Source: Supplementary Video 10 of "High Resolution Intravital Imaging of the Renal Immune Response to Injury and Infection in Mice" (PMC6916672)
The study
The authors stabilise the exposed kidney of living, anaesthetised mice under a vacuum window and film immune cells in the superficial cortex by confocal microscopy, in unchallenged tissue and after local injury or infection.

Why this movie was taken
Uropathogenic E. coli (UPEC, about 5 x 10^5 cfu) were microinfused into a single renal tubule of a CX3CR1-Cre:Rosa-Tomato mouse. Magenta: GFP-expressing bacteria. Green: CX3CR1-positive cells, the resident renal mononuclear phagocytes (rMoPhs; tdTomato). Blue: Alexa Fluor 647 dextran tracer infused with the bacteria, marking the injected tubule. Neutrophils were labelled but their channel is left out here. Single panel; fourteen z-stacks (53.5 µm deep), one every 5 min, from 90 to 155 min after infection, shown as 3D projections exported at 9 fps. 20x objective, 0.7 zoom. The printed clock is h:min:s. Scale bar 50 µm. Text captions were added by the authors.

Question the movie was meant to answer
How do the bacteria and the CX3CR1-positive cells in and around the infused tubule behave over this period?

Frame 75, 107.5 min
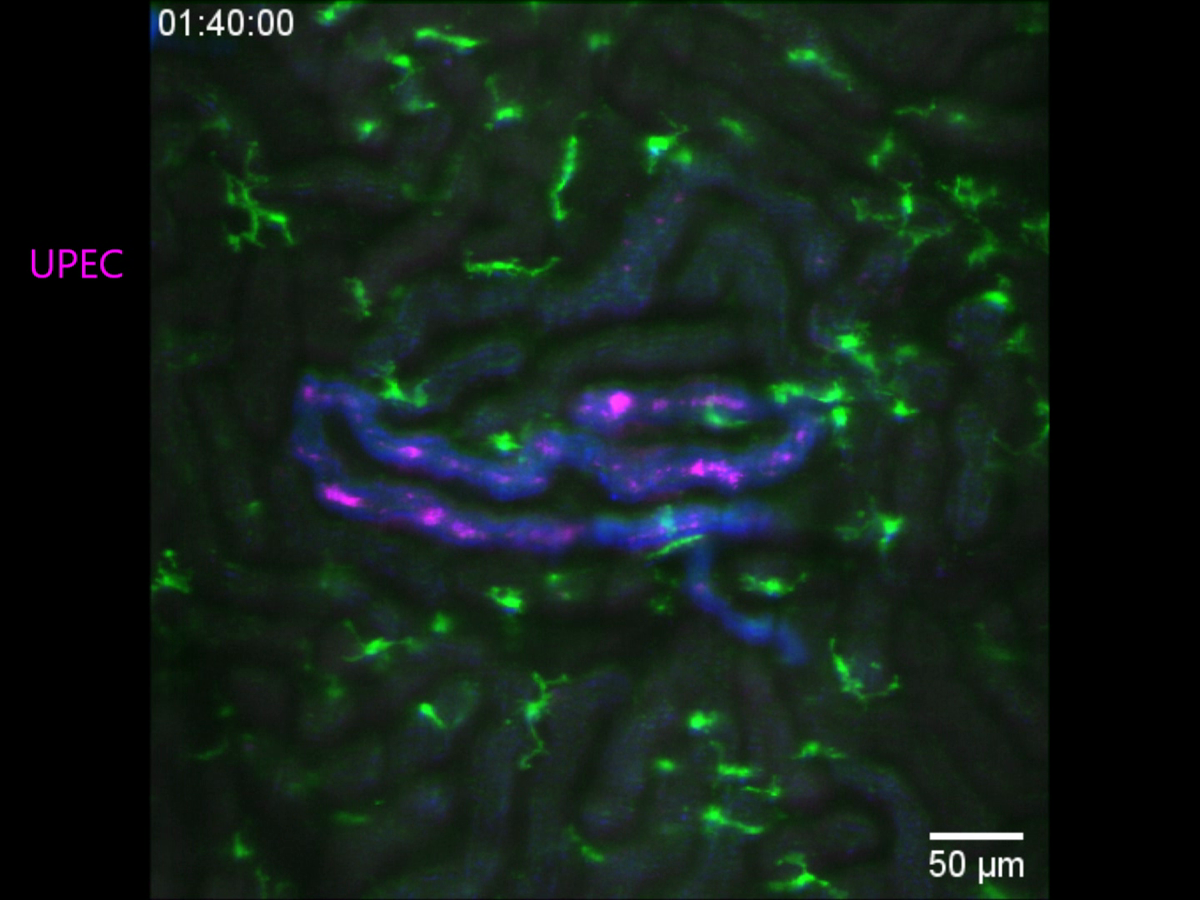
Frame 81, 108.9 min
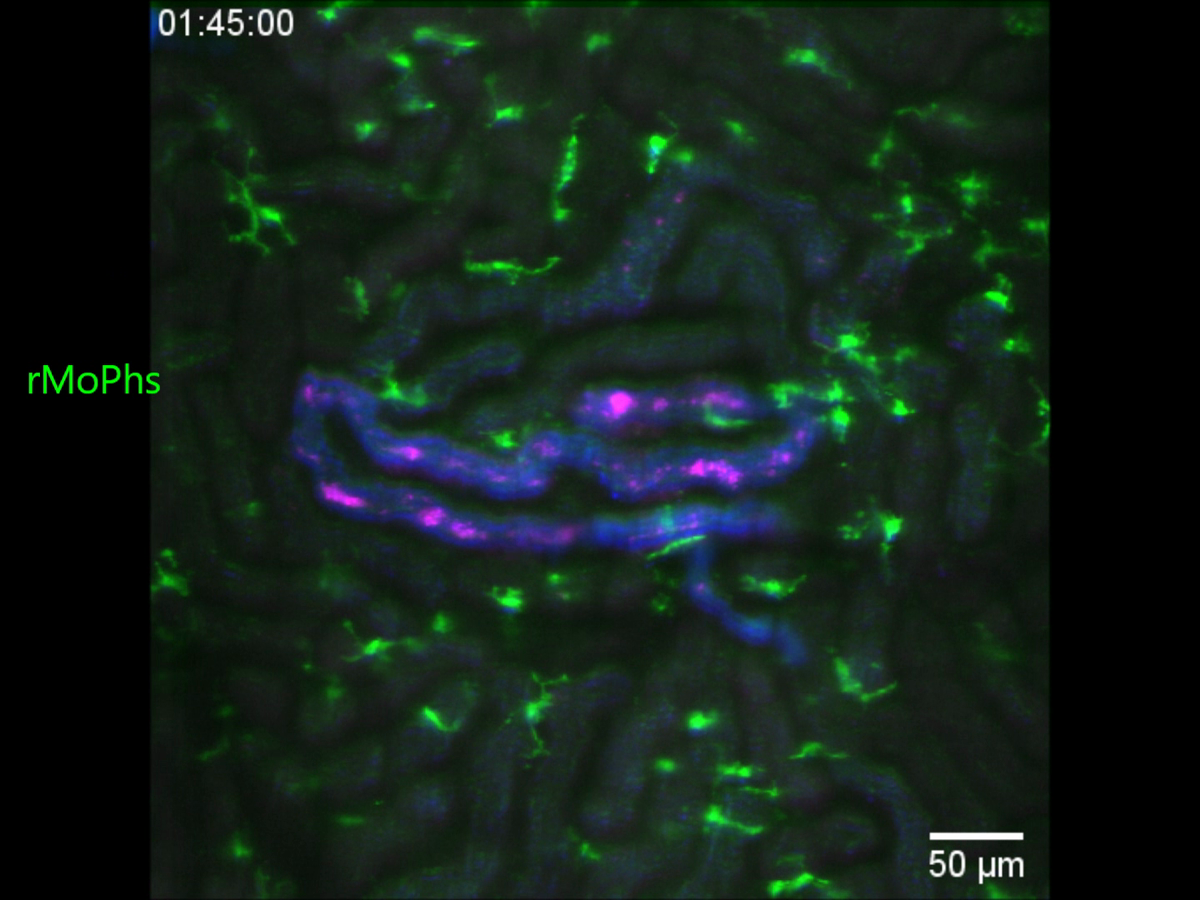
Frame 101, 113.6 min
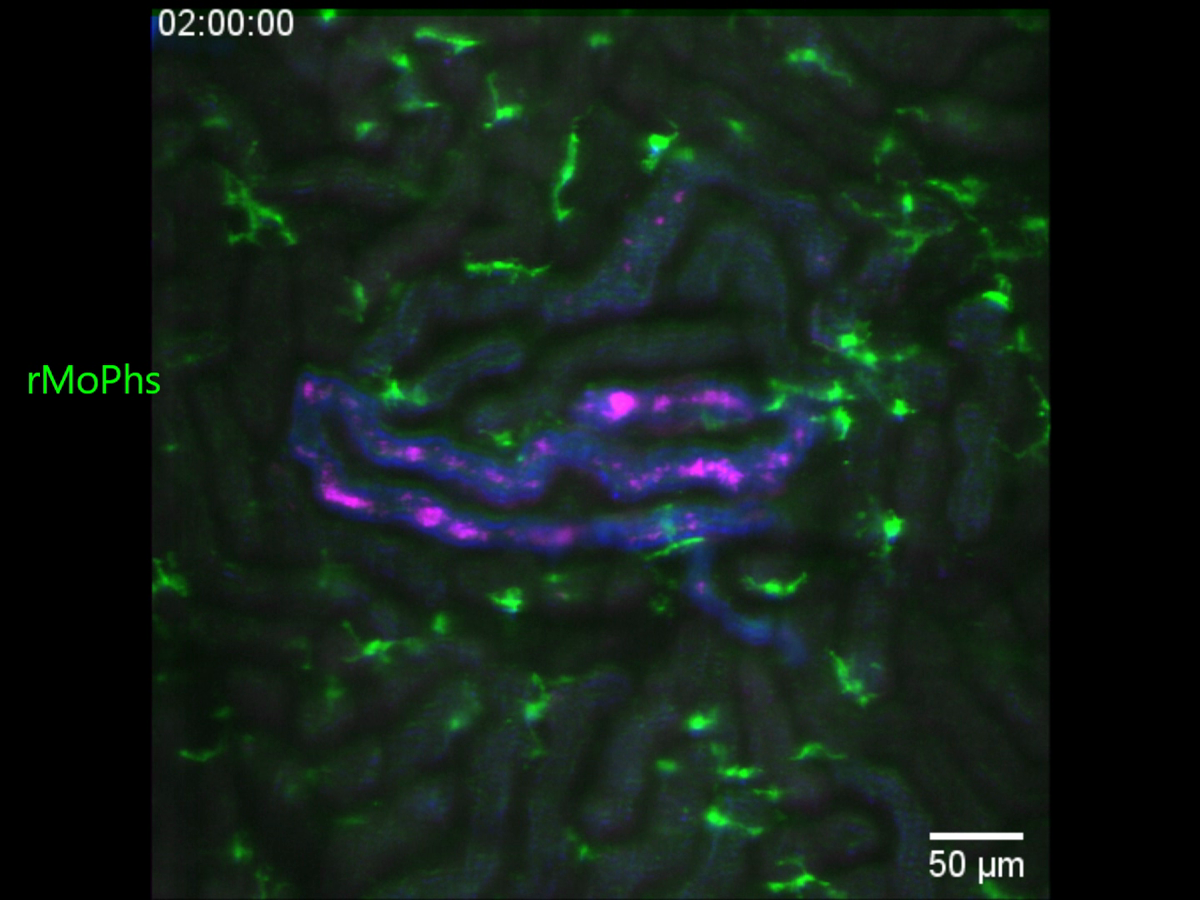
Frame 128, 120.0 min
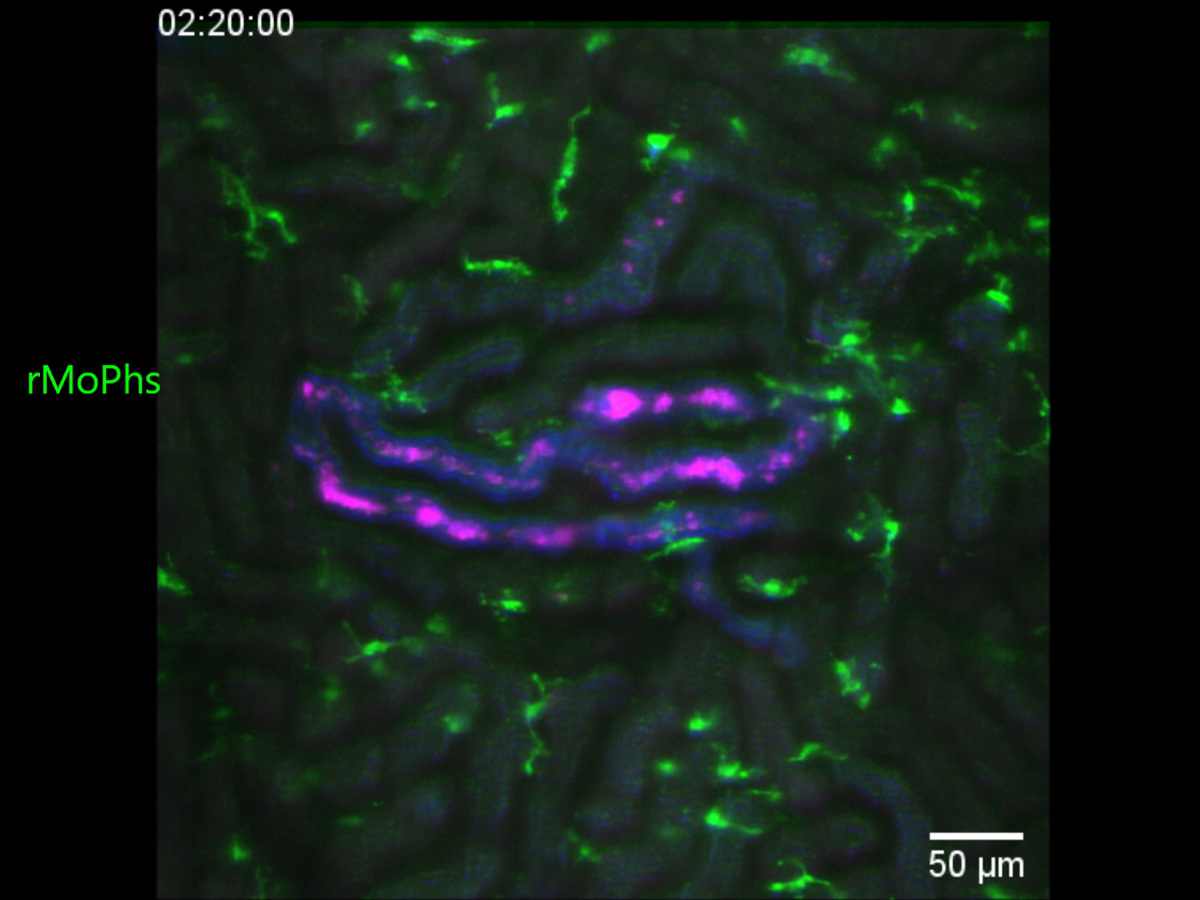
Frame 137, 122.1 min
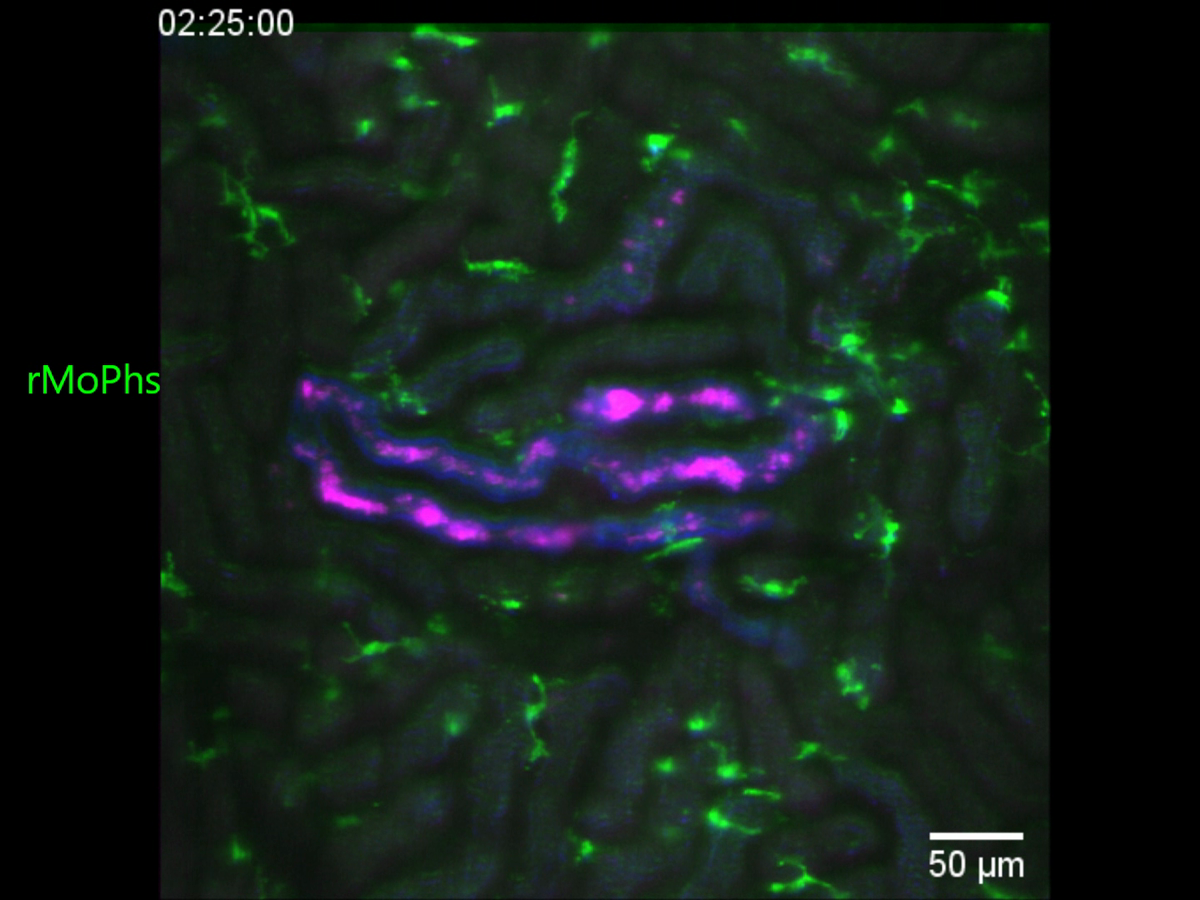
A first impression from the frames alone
Resident phagocytes thin out locally around the infected nephron instead of gathering there. Seen: several cells beside the loops fade or shrink at their own sites between 1:40 and 2:35. The cell in the hollow of the middle limb and the curved one under the upper limb change early, before 2:00, while most distant bodies persist. The notes count about half of bodies within 50 µm losing more than half their signal, against about one in six farther away. The authors' caption calls the network stable. Established: resident macrophages can be lost during acute inflammation, the 'macrophage disappearance reaction' of serous cavities. Inference: a small, local version may occur around one infected tubule, through death, retraction or flattening. The difference is only suggestive, because the near sample is small and strong bacterial or dextran signal could mask faint cells in the merge.

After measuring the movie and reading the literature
Some resident kidney macrophages collapse beside one infected tubule
In one recording of one mouse, 11 of 22 tracked bright green spots (mostly resident macrophage bodies) within 50 µm of an infected kidney tubule lost over half their fluorescence in about an hour, against 1 of 43 farther away; six of the near ones fell abruptly and three of those broke into fragments, but what caused it is untested.

The tests that would settle this are missing: there is no death dye, no sham movie showing phagocytes, and no clear repeat. The second infected movie is equivocal, with 1 of 5 nearby and 1 of 18 distant peaks lost.

The caption says the resident phagocyte network remains stable. For most of the field it does; close to the tubule it does not. Following each bright green spot with tolerance for small movements, 11 of 22 within 50 µm of the infected loops lost more than half their signal, against 1 of 43 farther away, and 0 of 33 beyond 75 µm. When the tubule outline is moved and rotated over the same cells, the contrast keeps only modest strength (p 0.013 and 0.028). A cruder measure agreed in direction but not convincingly (p 0.05-0.45).

Not all 11 are sound. One is a mobile object and two are faint spots over the dextran-filled limbs. Of the remaining eight, six fall abruptly, one fades gradually and one is a partial change. Three of the six clearly break into puncta: the cells at the upper bend, below the lower limb, and at 42 µm. The hollow and curved cells dim from about 100-110 min. Several near neighbours stay bright.

Bleaching should dim distant cells as well, and colour masking fails because green itself falls. Movement through the stack remains possible for cells that merely dim, and is less likely for those that fragment. I put local death at about 60%. It is an inference; the first reader's alternatives, retraction and flattening, fit only some partial declines.

Video 9 shows the same cells with neutrophils. Two of the six abrupt losses precede any detected contact; one has slight contact in the stack where it fragments; two have brief earlier contact; one is surrounded as it collapses. Sampling is every 5 min, and exposure does not predict loss overall. What kills the cells, if they die, is untested. UPEC toxin kills macrophages in culture (PMC5989160), but puncture, leakage or ischaemia could act here too, and a faint bacterial-coloured spot lies outside the loops near one lost cell. Sterile injury in another mouse shows 2 of 63 losses, an imperfect comparison.

The paper does not report the loss and calls the network unaffected, although its Figure 7B shows the hollow and curved cells at 60 and 90 min and faded at 120. It cites whole-kidney falls in phagocytes after infection. What is left as new is where and when single cells are lost, in one field of one mouse.

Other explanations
1. Retraction, flattening or departure (about 15%): fits (782,393) and distant dendrite changes, and mobile objects do come and go (851,532; 892,684). It does not fit the 3 cells that leave puncta. A displaced body was looked for only within the roughly 18 µm crops.

2. Axial shift, swelling or focus (about 15%): about 1% in-plane expansion and growing blank margins make it possible, and depth cannot be read from a projection. Asynchronous single-cell falls and sharp puncta argue against it for the fragmenting cells; the curved cell, which simply dims, is less safe.

3. Bleaching, phototoxicity or gain (under 5% as main cause): distant medians stay 0.93-0.98.

4. Masking or compression (under 5%): green itself falls, but faint spots over the dextran limbs could be tracer colour.

5. For the cause of death, not its occurrence: puncture, leakage or ischaemia and not bacteria. The paper says infusion can perforate capillaries or leak, and Video 12 shows disturbed perfusion at 3.5 h. No phagocyte sham excludes this; I give it about 35% of the death reading.

6. Neutrophil killing or engulfment: possible for (511,601), not excluded for three others between samples.

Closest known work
Nearest opened: PMC5989160 (passages): UPEC haemolysin kills human macrophages in culture, and it cites rapid killing of mouse macrophages. Same pathogen class and possible outcome; here the cells are resident, in living kidney, and neither toxin nor death was tested. Left as new: the location and timing of single-cell losses around one tubule.

PMC6916672 (opened): the source; states the network is unaffected, and cites whole-kidney falls in phagocytes (its ref. 29, original not opened), without location or single-cell timing.

PMC4810136 (passages): in UPEC bladder infection resident Ly6C-negative macrophage numbers stay constant; contrary outcome, other organ.

PMC8550376, PMC7387347 (abstract openings only): haemolysin and pyroptosis or caspase-1. PMC8648768 (opening only): neutrophil swarm control. Macrophage disappearance reaction: general knowledge, not opened.

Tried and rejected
Bleaching: not the main cause, distant cells stable. Merge masking: not supported by the green channel. Fixed-mask integration: same direction but p=0.05-0.45 under the moved-mask null; it counts moving dendrites (49, 40, 55), a mobile object (56) and a cell at the image edge (58) as losses. Neutrophil contact as a general cause: not supported. Video 11 as a repeat: equivocal. Video 12 as sham: no phagocyte channel. Whole-image correlation in a check returned near-zero shifts, locked by static content; local registration in a check used instead. My first draft overstated how many cells fell without neutrophils, and did not separate faint spots and mobile objects from cell losses; both are corrected.

